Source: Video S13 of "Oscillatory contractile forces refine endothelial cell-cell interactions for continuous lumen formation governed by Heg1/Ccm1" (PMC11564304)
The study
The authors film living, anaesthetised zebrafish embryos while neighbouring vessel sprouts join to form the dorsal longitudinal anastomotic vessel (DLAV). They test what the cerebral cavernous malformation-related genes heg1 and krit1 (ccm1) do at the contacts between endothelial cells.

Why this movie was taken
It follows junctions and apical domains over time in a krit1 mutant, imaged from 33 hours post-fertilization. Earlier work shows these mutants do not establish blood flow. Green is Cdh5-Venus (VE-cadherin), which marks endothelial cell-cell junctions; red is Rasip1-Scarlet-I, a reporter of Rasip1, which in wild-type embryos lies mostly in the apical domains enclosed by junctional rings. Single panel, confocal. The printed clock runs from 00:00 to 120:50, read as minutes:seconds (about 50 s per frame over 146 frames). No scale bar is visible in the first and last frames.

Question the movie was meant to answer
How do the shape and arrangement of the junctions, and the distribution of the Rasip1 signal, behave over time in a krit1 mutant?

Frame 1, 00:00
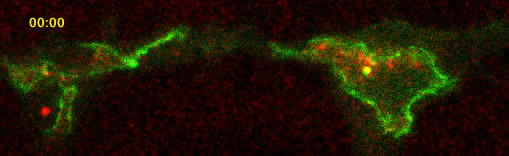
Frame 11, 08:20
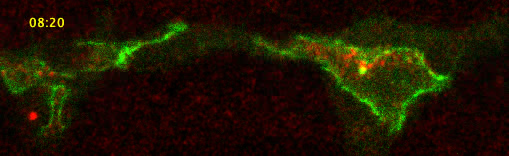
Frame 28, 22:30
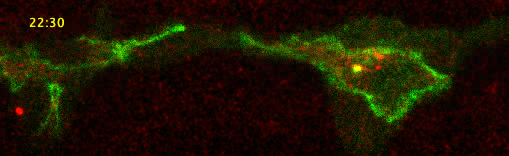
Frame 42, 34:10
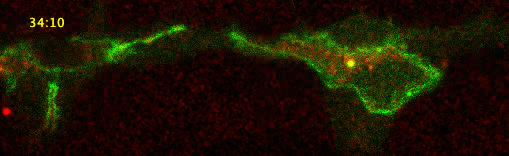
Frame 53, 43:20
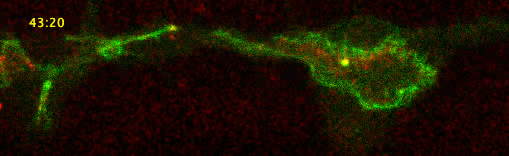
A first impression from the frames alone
One VE-cadherin/Rasip1 body lasts the whole movie, its two signals part and rejoin, and it travels with the stretching neck. Seen: one compact double-labelled spot is present in every sampled frame, while other Rasip1 puncta last minutes. Rasip1 is dorsal to VE-cadherin at the start, coincides with it in the middle, is dorsal again from about 67 to 105 min, then largely coincides. The spot also moves steadily away from the ring's far corner as the neck lengthens, so it is carried by, or anchored to, material moving toward the neighbour. Established: first contacts carry both proteins, and junctional proteins are normally cleared from the new apical surface. Inference: it could be an uncleared remnant of the first contact held on the apical membrane, or paired endosomal compartments. A remnant would mean that clearance failed locally and permanently in this mutant.

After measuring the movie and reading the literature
A long-lived junction-protein speck inside a vessel ring
In one fish embryo lacking krit1, one bright speck carrying a cell-adhesion protein and its partner Rasip1 lasts at least two hours inside one forming vessel ring, but it moves with the vessel stalk rather than the stretching tip, and a similar adhesion-protein speck lasts half an hour in a normal embryo.

What is missing comes first. No z-stack, reporter-negative embryo, organelle marker, photobleaching or sibling count exists in these files, so the identity and cause of the body are untested. The evidence is one body in one ring of one krit1 mutant.

That body, bright for both VE-cadherin and Rasip1, lasts the whole two-hour movie, 146 of 146 frames. Other Rasip1 puncta are shorter-lived, although one lasted about 69 minutes. Its red is not spill-over: a second bright green spot and the brightest junctions carry far less red.

The two signals do shift. For the first quarter hour, and from about 66 to 105 minutes, Rasip1 sits about 2.5-3 pixels dorsal of VE-cadherin, against about 1 pixel between. The early shift is partly other puncta crowding against the spot. The late one is a dumbbell in averaged frames, with red dimming and then partly recovering. The change is only about 0.3-0.4 um within a saturated 1.5 um spot, and 43% of late values overlap the middle range. It suggests two attached parts that tilt or part slightly.

The travel needs correcting. The spot moves 45 pixels left and the stalk beneath 40-44. The far corner moves 23, while the neck tip moves 111, so spot-to-tip distance grows from 99 to 165 pixels. The spot rides with the cell body; it is not anchored to material heading for the neighbour.

The mutant interpretation is not supported. The ring is already open at frame 1, so origin from first contact is never seen. In 1 of 5 other movies, wild-type S10, a compact VE-cadherin spot sits below the dorsal ring border for about 31 minutes. It has no Rasip1 reporter, so the double label was compared in none. The other four gave only weaker or broken tracks, including one of 32 detections over 59 frames in krit1 S8.

The source paper pictures the spot in Fig. 6D without marking it and calls krit1 apical compartments largely free of junctional material. The nearest paper opened, PMC11550478, describes VE-cadherin particles in wild-type apical compartments and shuttling Rasip1 clusters; PMC8380458 reports apical VE-cadherin in ccm1 morphants. What is left as new is the two-hour life of this one doubly labelled body.

My reading, inferred, is a stable VE-cadherin-rich compartment or apical cluster with Rasip1 attached. An autofluorescent granule or debris remains possible.

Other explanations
1. Uncleared remnant of first contact, a permanent local clearance failure from krit1 loss: about 0.1. For: first contacts carry both proteins; ccm1 morphants keep apical VE-cadherin. Against: the ring is already open at frame 1, so origin is not seen; the source finds krit1 apical compartments largely devoid of junctional material; a wild-type ring has a similar VE-cadherin spot. One body cannot show a mutant effect.

2. Autofluorescent granule, pigment or debris over the vessel: about 0.25. For: among the brightest objects in both channels, display-saturated, drifts with tissue, no z. Against: the centroid offset changes and red alone falls and recovers, which a single granule does not easily give; two attached granules could.

3. Engulfed fragment of a dying endothelial cell: about 0.05; no direct evidence either way.

4. Bleed-through or repeated frames: rejected. Misregistration may explain the resting -1 px but not its change.

5. Anchoring to material moving toward the neighbour: rejected; the neck tip runs away from the spot.

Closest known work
Nearest, opened: PMC11550478, same group and reporters. Same: a few Cdh5-Venus particles in wild-type apical compartments, more in rasip1 mutants, which disperse, aggregate or rejoin junctions; Rasip1 and Cdh5 coincide at first contact and then segregate; Rasip1 forms clusters that shuttle between junction and apical surface. Left as new: one doubly labelled body followed for two hours in one krit1 ring, its small colour shift, and its co-motion with the stalk. I read passages, not the whole paper or its movies.

PMC8380458 (opened in passages): ccm1 and heg1 morphants accumulate VE-cadherin in the apical compartment. Differs: immunofluorescence, no lifetime or tracking.

PMC11564304 (source, opened): pictures the spot without comment.

PMC3946293 (not opened): VE-cadherin trans-endocytosis between endothelial cells, a possible route to such a compartment.

PMC4733052 (not opened): Heg1 binds Rasip1 and brings it to junctions.

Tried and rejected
Bleed-through: rejected. Repeated frames: none. Automated corner and ventral-apex landmarks failed on some frames and a first neck-tip search failed after frame 58; replaced by stalk edges, re-measured corner and a gap-based neck tip. Top-blob-per-frame comparison between movies jumped between junction maxima, so linked round-blob tracks were used. A rank test on middle versus late offset gave p about 2e-16, but frames are correlated and ranges overlap, so it is not relied on. A literature search for autofluorescent or dying-cell puncta found nothing relevant. Against permanence being unusual: a second green spot in the same ring lasts about 42 min (frames 27-77).

